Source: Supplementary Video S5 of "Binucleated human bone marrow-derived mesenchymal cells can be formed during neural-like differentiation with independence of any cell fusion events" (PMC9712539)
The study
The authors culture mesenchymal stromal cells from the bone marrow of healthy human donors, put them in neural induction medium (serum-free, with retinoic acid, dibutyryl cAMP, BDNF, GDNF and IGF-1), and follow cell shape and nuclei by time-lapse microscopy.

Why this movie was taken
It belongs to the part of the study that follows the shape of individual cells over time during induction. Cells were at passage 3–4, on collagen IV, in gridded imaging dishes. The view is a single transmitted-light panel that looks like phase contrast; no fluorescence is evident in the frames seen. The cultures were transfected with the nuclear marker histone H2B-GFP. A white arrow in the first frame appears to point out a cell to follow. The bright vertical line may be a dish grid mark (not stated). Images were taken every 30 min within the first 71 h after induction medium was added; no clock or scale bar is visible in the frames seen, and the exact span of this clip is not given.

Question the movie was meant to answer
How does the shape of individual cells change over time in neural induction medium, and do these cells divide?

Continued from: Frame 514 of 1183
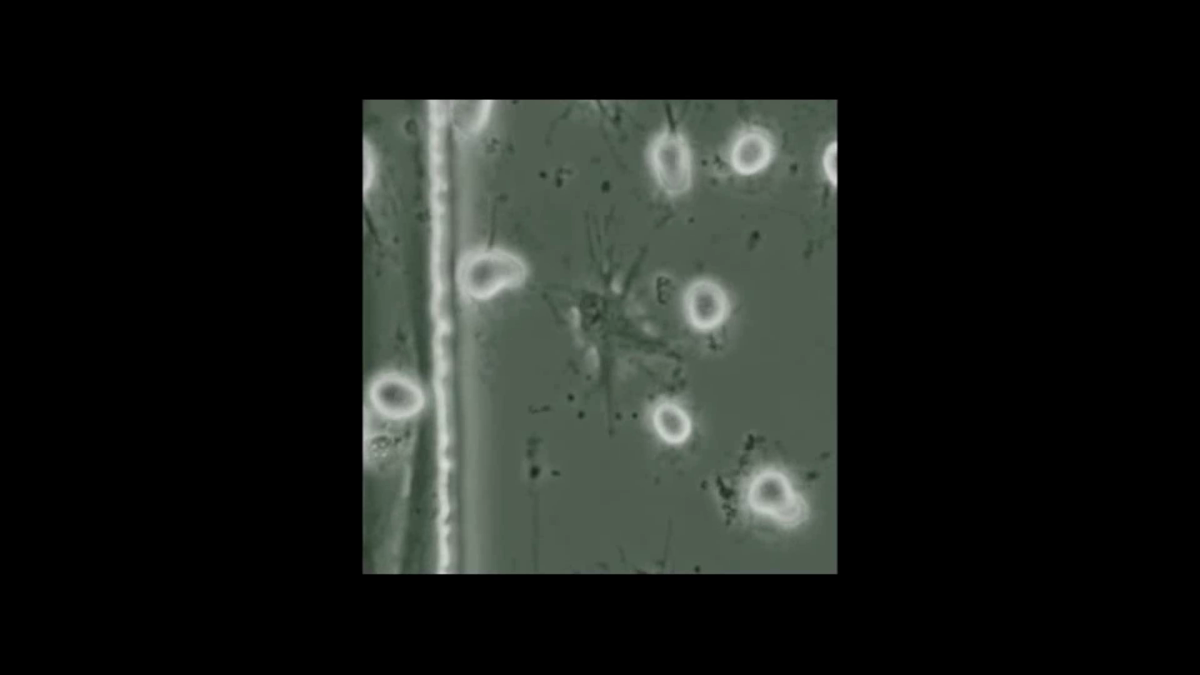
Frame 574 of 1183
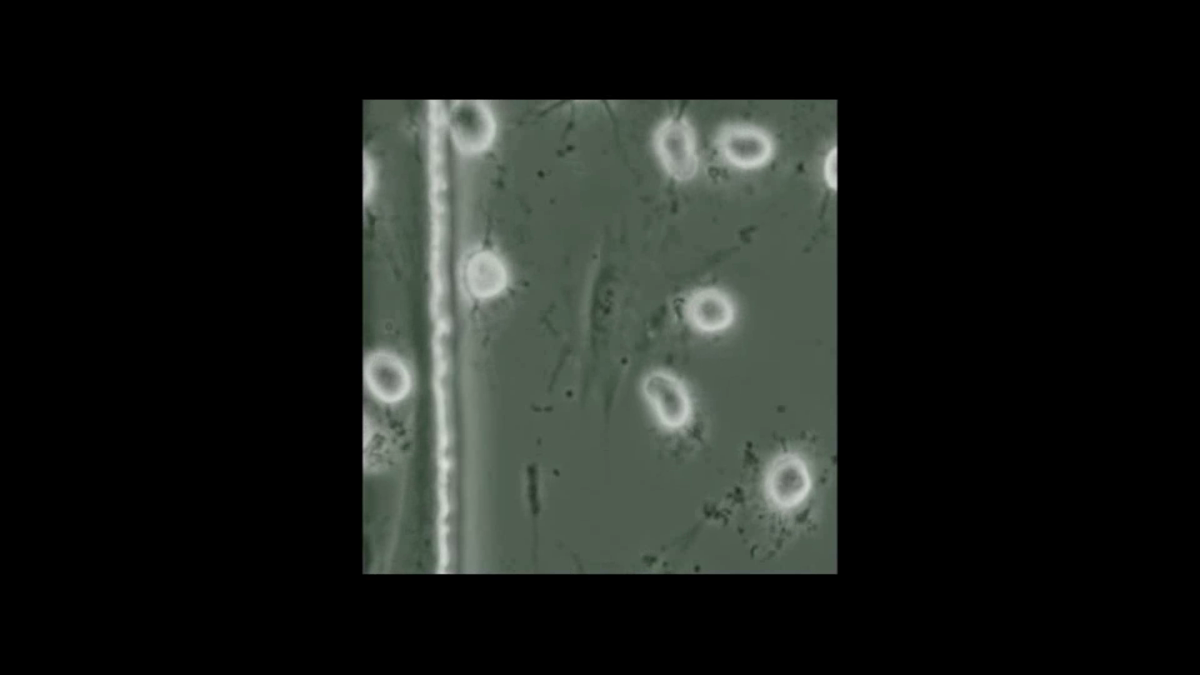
The arrowed cell, which now occupies the centre, settles the question left by its sudden flattening: this central cell is alive and has re-spread, so rupture now looks unlikely. It first becomes so thin that its borders almost vanish, then gains a tapered, fibroblast-like outline around a nucleus with dark spots, probably nucleoli. Its margins and tips keep shifting. Adhesions and actin-driven protrusion have probably overcome cortical tension, so even a nearly bare, rounded cell can return to a mesenchymal shape while still in the dish.

Other rounded cells may be approaching the same switch. The lower-right cell reabsorbs its lobe, compacts and then puts out short, fine processes all around. The slender cell draws in its lobe, becomes uniformly bright, probably taller, and gains short processes on several sides. Such fringes preceded spreading in the central cell. Mitotic rounding could also brighten a cell, but no furrow or daughters appear.

The small cell below the spread one becomes waisted but stays whole. Mottled bodies appear briefly and disappear, as loose dying cells would.

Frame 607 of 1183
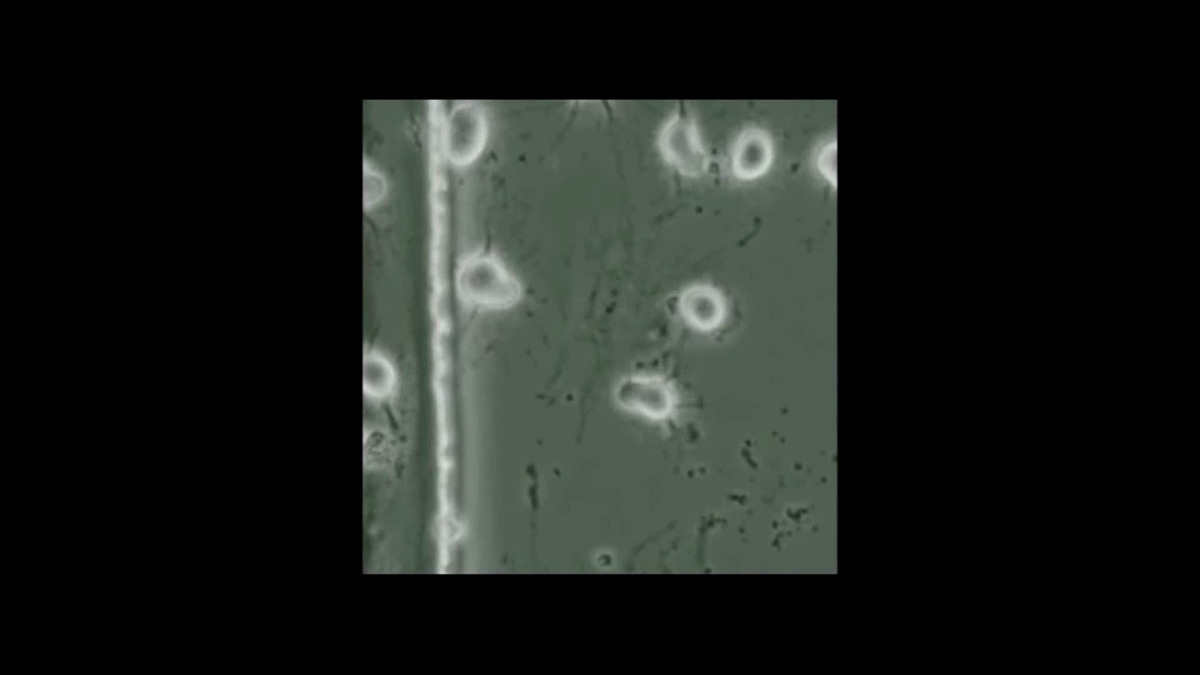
The lower-right cell fails to re-spread as I had suggested and is lost from the surface. Its body broadens and turns mottled, then goes hazy and vanishes, leaving only dark scattered remnants. Detachment is likely, since the haze fits a body lifting out of focus once its last adhesions give way, but lysis is possible. Re-spreading is less likely, because no arms or nucleus appear as they did in the central cell. A fringe of fine processes therefore does not predict spreading.

The slender cell also stays rounded: it loses its uniform brightness and pushes out a lobe that swings from its lower end to its side, more likely a moving nucleus than outgrowth, while cortical tension keeps the body compact. The waisted cell swings nearly horizontal and leaves residues behind, with fine processes at its trailing end, probably retraction fibres that still tether it. It does not split.

The central cell remains spread and becomes thinner, its nuclear spots still visible and its lower tip advancing, so its adhesion is holding. No division is visible.

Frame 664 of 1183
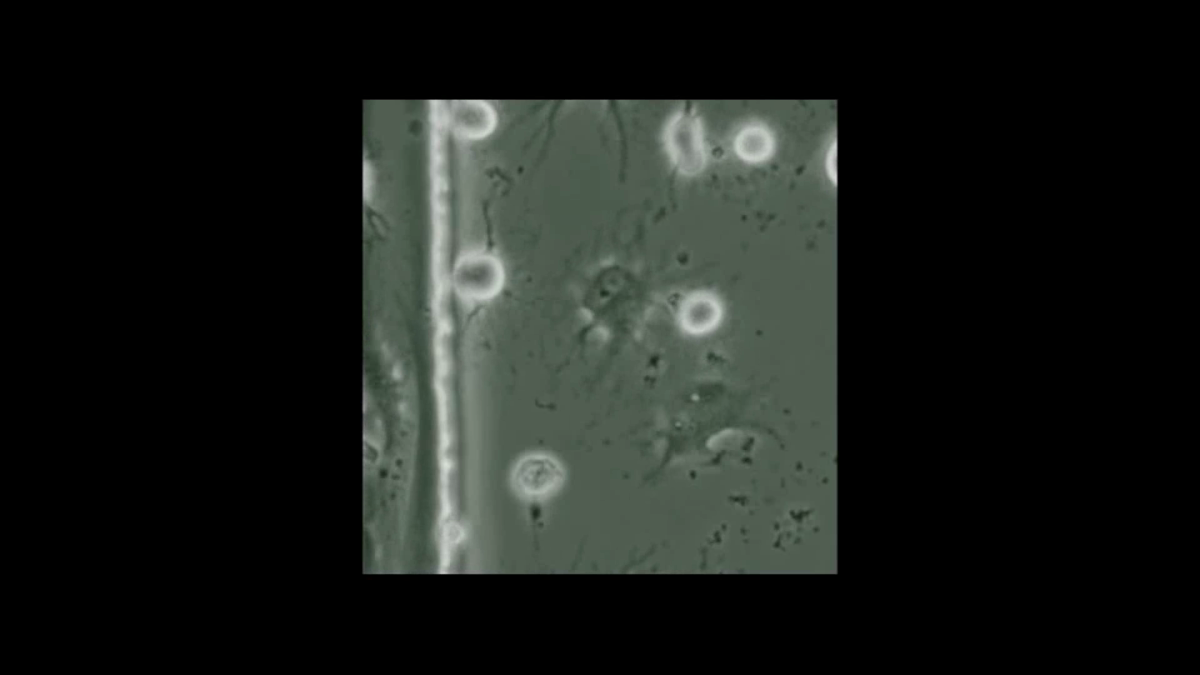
A second rounded cell returns to a spread shape, repeating the central cell's sequence. The waisted cell thickens the fine processes on one side, then loses its bright rim as the body flattens toward them, ending as a broad, thin sheet with granules and a bright curved lip, probably a ruffle or fold. That side was therefore the future spreading front, not simply the trailing end I described. Cytoplasm probably flows along anchored fibres while actin protrusion and new adhesions overcome cortical tension. At the far left, another rounded cell thickens its processes and is replaced by flat, textured material; it may have re-spread too, though it is partly out of view.

The central cell's adhesion is less secure than I suggested: its long lower tip withdraws, and its margin forms shifting bright lips, then knobs, probably ruffles or local retraction. The slender cell absorbs its lobe but stays round. Mottled bodies appear abruptly, probably loose dying cells. No division is visible.

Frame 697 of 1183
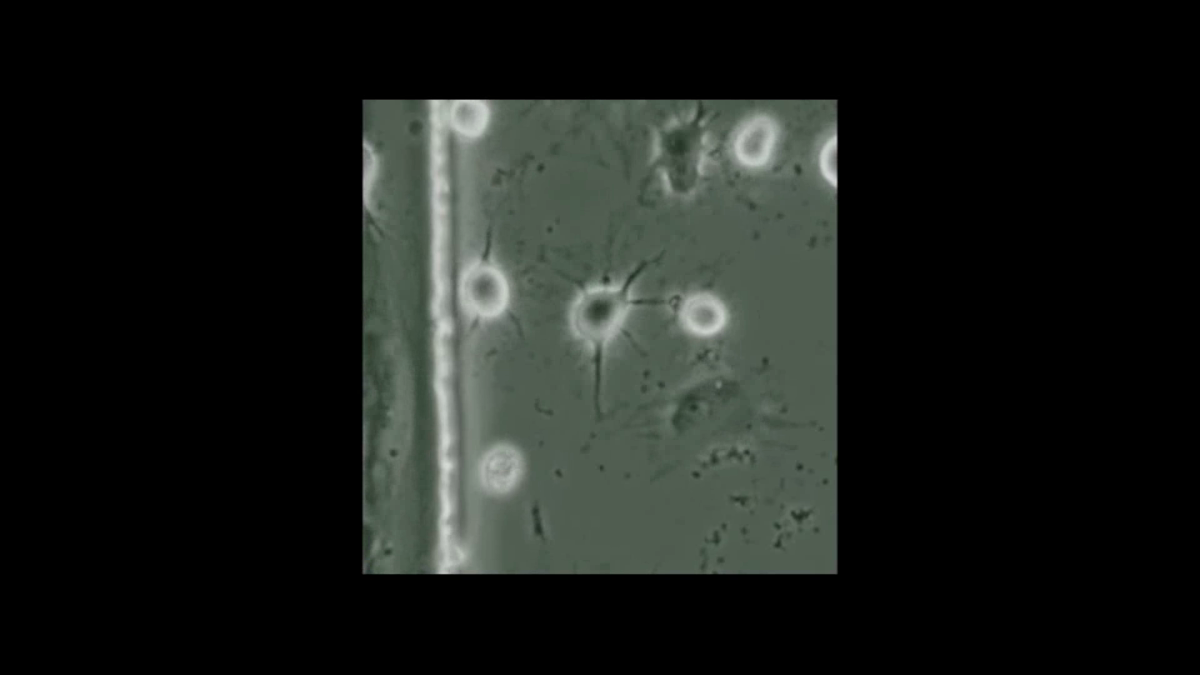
The central cell loses its spread shape and rounds again, so it has now cycled from round to flat and back without dividing. Its margin withdraws abruptly into bright concave scallops with two forked lower arms, then the body compacts and thickens with processes all around, much like the first-wave collapses. Cortical tension has probably overcome its adhesions once more. The two lower arms thin and give way to one straight process ending about where they had faintly met, so fibres probably merged or tightened rather than grew. Another process reaches the neighbouring round cell, but contact alone does not make it a neurite.

Switching remains unsynchronised. The cell below it stays flat, loses its bright lip and extends fine lateral streaks around a visible nucleus, supporting re-spreading. The top-centre cell, rounded until late, suddenly turns dark and angular with spiky margins; it may be starting to re-spread, though collapse is possible. The slender cell stays round with fine processes. No division is visible.

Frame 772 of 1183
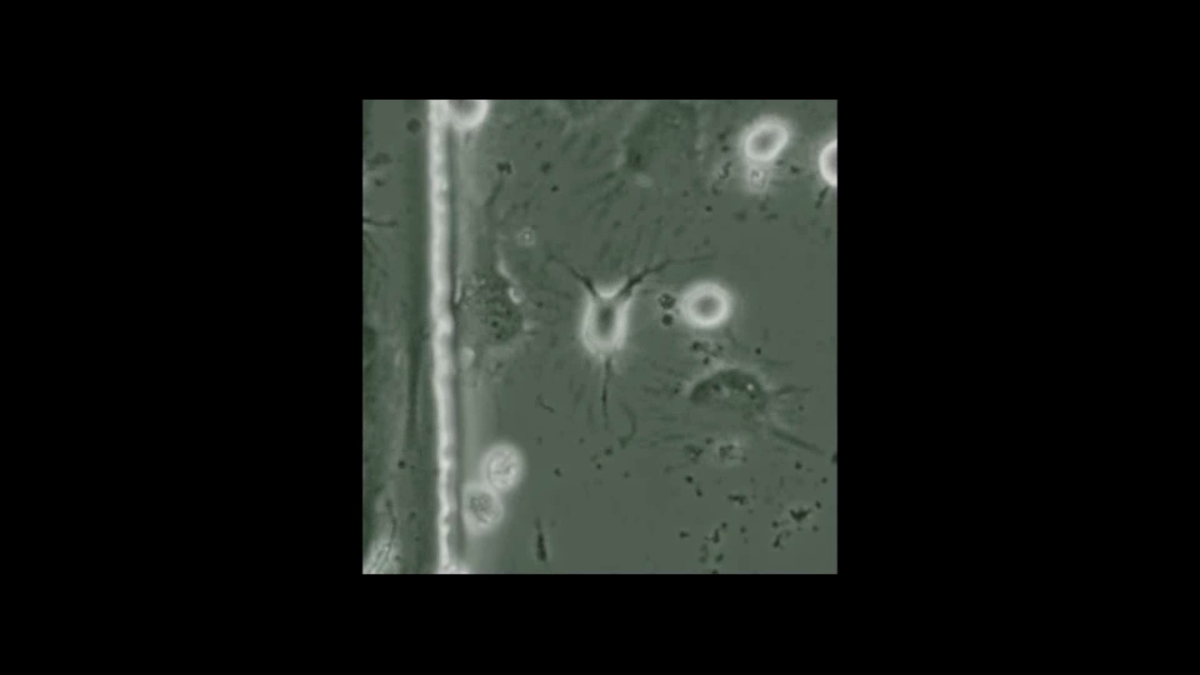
Re-spreading now reaches two more cells, so the rounded state again proves reversible. The top-centre cell keeps flattening from its dark, angular stage into a very thin sheet with fine parallel streaks, which rules out the collapse I considered. The slender cell stays round with a growing fringe, then quickly tapers and flattens beside the grid line into a granular body with dark spots, probably nucleoli, and bright marginal lips. New adhesions and actin protrusion have probably overcome cortical tension.

The central cell stays tall but remodels its arms. It elongates, loses contact with its round neighbour, and its upper arms thicken, branch and reach farther. Its lower process shortens, returns thick and hooked, then thins. This suggests some active extension, though cytoplasm refilling existing fibres could contribute, and no stable neurite results.

The flat cell below it widens, then partly contracts into a dome. Two mottled bodies now lie together, but the second arrived separately, so they are not daughters. No division is visible.

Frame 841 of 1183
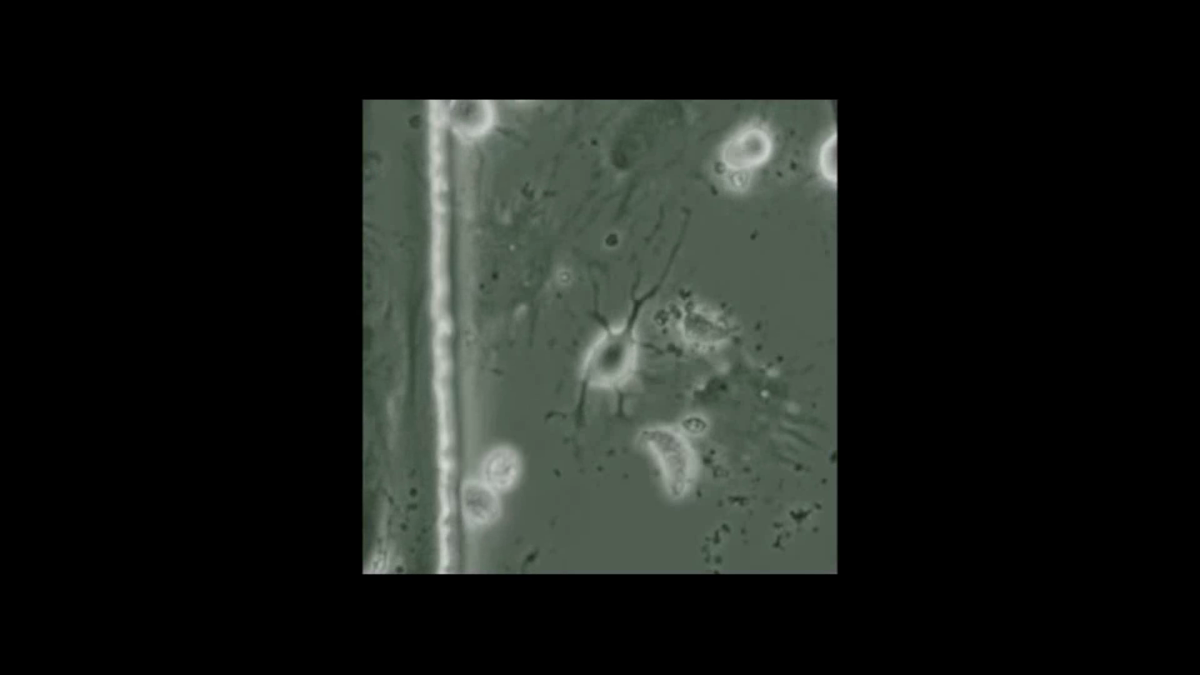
The central cell holds its upright, branched shape while its processes keep remodelling. Its body moves away from its upper arms, which branch and lengthen. The longest arm follows a fine line visible earlier, so cytoplasm filling an existing fibre and tension from the moving body could explain much of it, with some active growth possible. Below, its single process gives way to two, then a fan, then thicker arms at new positions, suggesting rapid turnover of attachments rather than stable neurites.

Its round neighbour slides toward the flat cell below, then shrinks into an angular, briefly tapered body shedding fragments, and finally loses its bright halo to become granular. It is probably dying, though early re-spreading is not excluded.

The domed cell flattens again, throwing up bright marginal lobes, probably membrane ruffles or folds. The slender cell stays spread. Mottled oval and crescent-shaped bodies appear abruptly, probably loose dying cells or fragments, not daughters. No division is visible.

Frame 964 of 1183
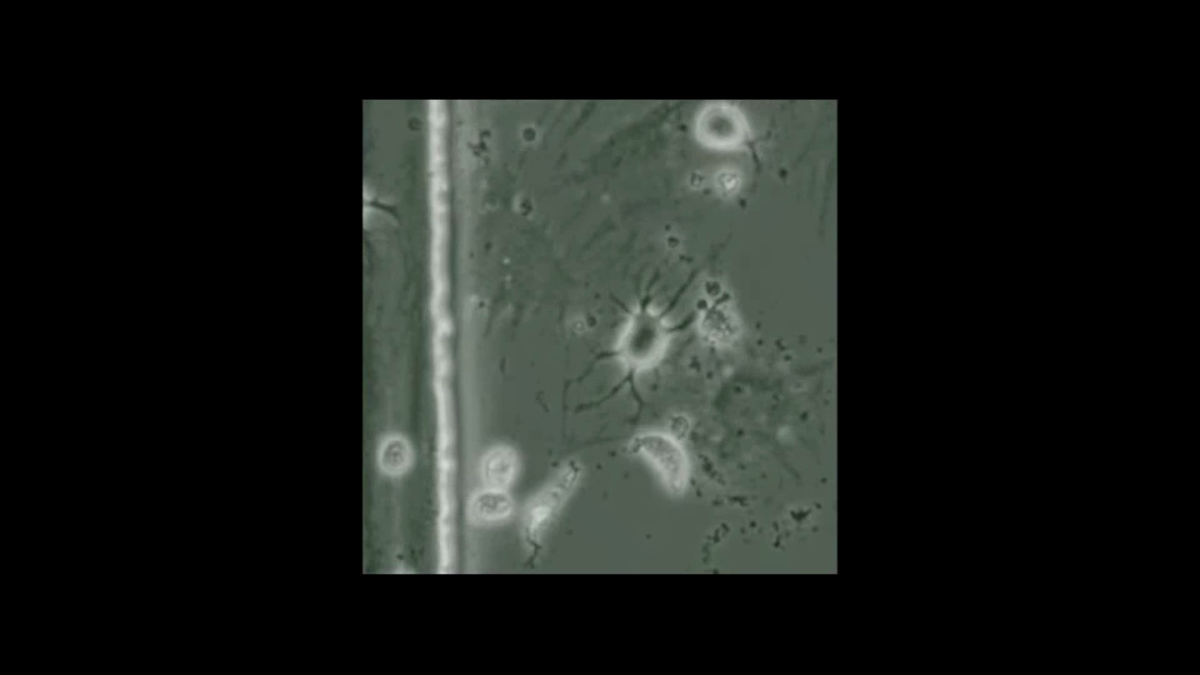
The central cell completes a second cycle, from upright and branched to flat and back again, and this cycle shows where its neuron-like arms come from. Its body first broadens and darkens while the arms thicken, then flattens into a sheet so thin that only bright marginal lips and a tapered lower corner mark it. It stays spread for about 3.5 h, then abruptly rounds with arms all around. Faint lines now trace its recently occupied margin, and the lower arms lie within that outline, so they are best explained as cytoplasm withdrawn around surviving adhesions, not outgrowth. Cortical tension and adhesion probably keep trading dominance.

The shrunken neighbour stays granular and never re-spreads, which strengthens the case that it is dying. The flat cell below stays spread. By the grid line at the top, a round cell gives way to dark branched material, through re-spreading or collapse. At upper right, mottled bodies briefly touch the round cell without any furrow, so division is not shown; that cell then tapers with a dark bent process and is round again within about an hour, keeping a short tail, so it too switches shape.

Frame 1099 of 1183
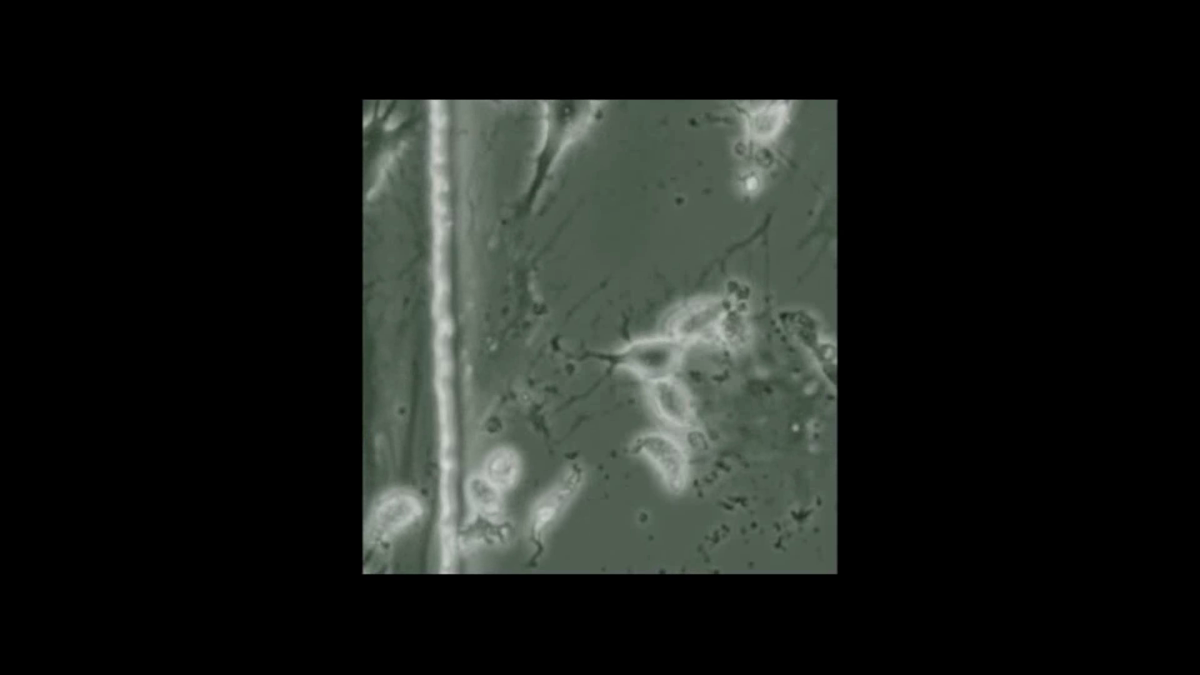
The central cell stays upright through a tug-of-war between its anchors, which explains much of its changing arms without stable neurite growth. Its body first shifts away from the shrunken neighbour and gathers its upper arms into one thick, forked trunk; it then moves back, and branched arms lengthen on the side it is leaving. One of these refills a faint line left by an earlier arm, so cytoplasm probably flows along surviving fibres under tension, although some active extension is possible.

Retraction also returns elsewhere: at the top, beside the grid line, a cell emerges late with bright concave flanks and a long tapered tail, as streaks of the flat material there fade. At upper right, the smooth round cell slips partly out of view and returns, while a separate bright, spiky body appears beside it, turns mottled and is lost; it arrived from outside, so the pair is not a division. The flat cell below the central one mostly just ruffles.

Two pale bodies abruptly abut the central cell. They are probably loose cells or lobes rather than daughters, because its arms persist and no furrow is visible; other mottled bodies drift or vanish.

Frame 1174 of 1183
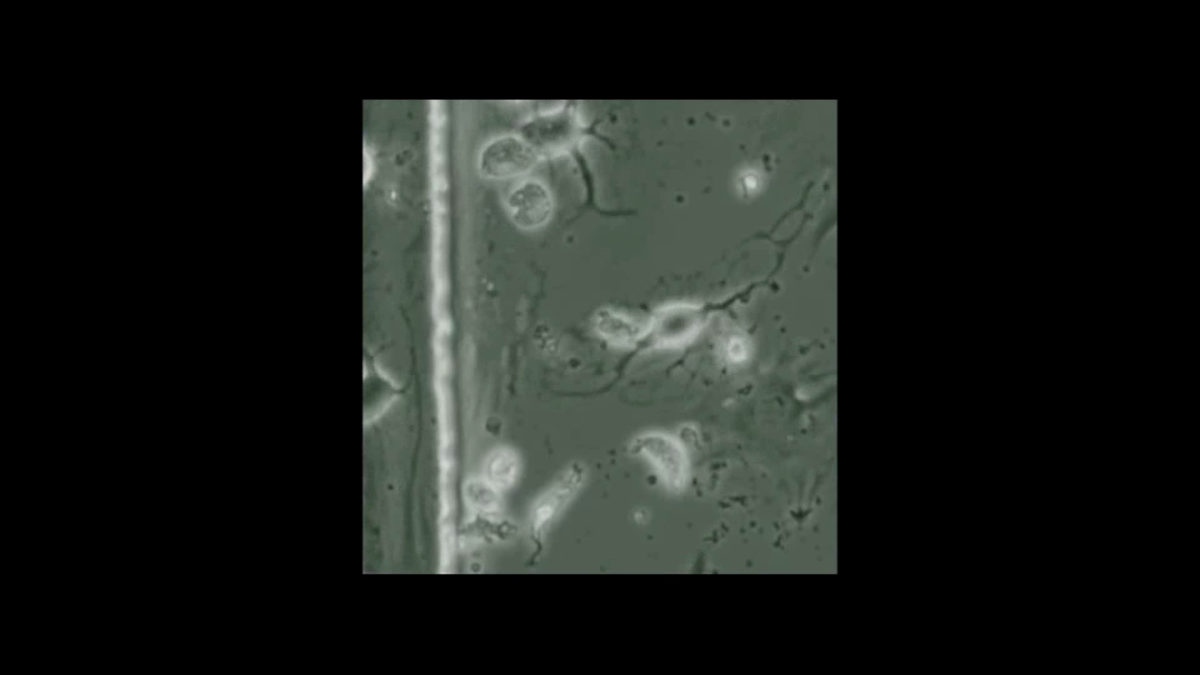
The central cell now gives the clearest candidate for active process growth in the movie. Once the two pale bodies leave, supporting loose material rather than daughters, its body shifts toward the upper right. The arm on that side thins, then re-forms, branches into loops and carries its tip forward by about one cell-body width in some 2 h. A body moving toward its own arm cannot stretch the tip forward, so actin and microtubules may be extending it. However, much of the arm first shows as a faint line and then thickens, and a faint beaded line reached about as far on a neighbouring course hours before, so cytoplasm filling an old fibre remains possible. The opposite arms keep re-forking, and a loose granular body comes to rest against that side.

The top cell by the grid line withdraws its tapered tail, becomes star-shaped, then thickens a dark bent arm, again suggesting remodelling. Two granular round bodies later touch beside it, but they arrived separately, so they are not daughters. At the left edge, another cell shows concave, retracting margins.

The shrunken neighbour condenses into a small bright body, further supporting death. The upper-right cell disappears, through detachment or leaving the field. No division is visible.

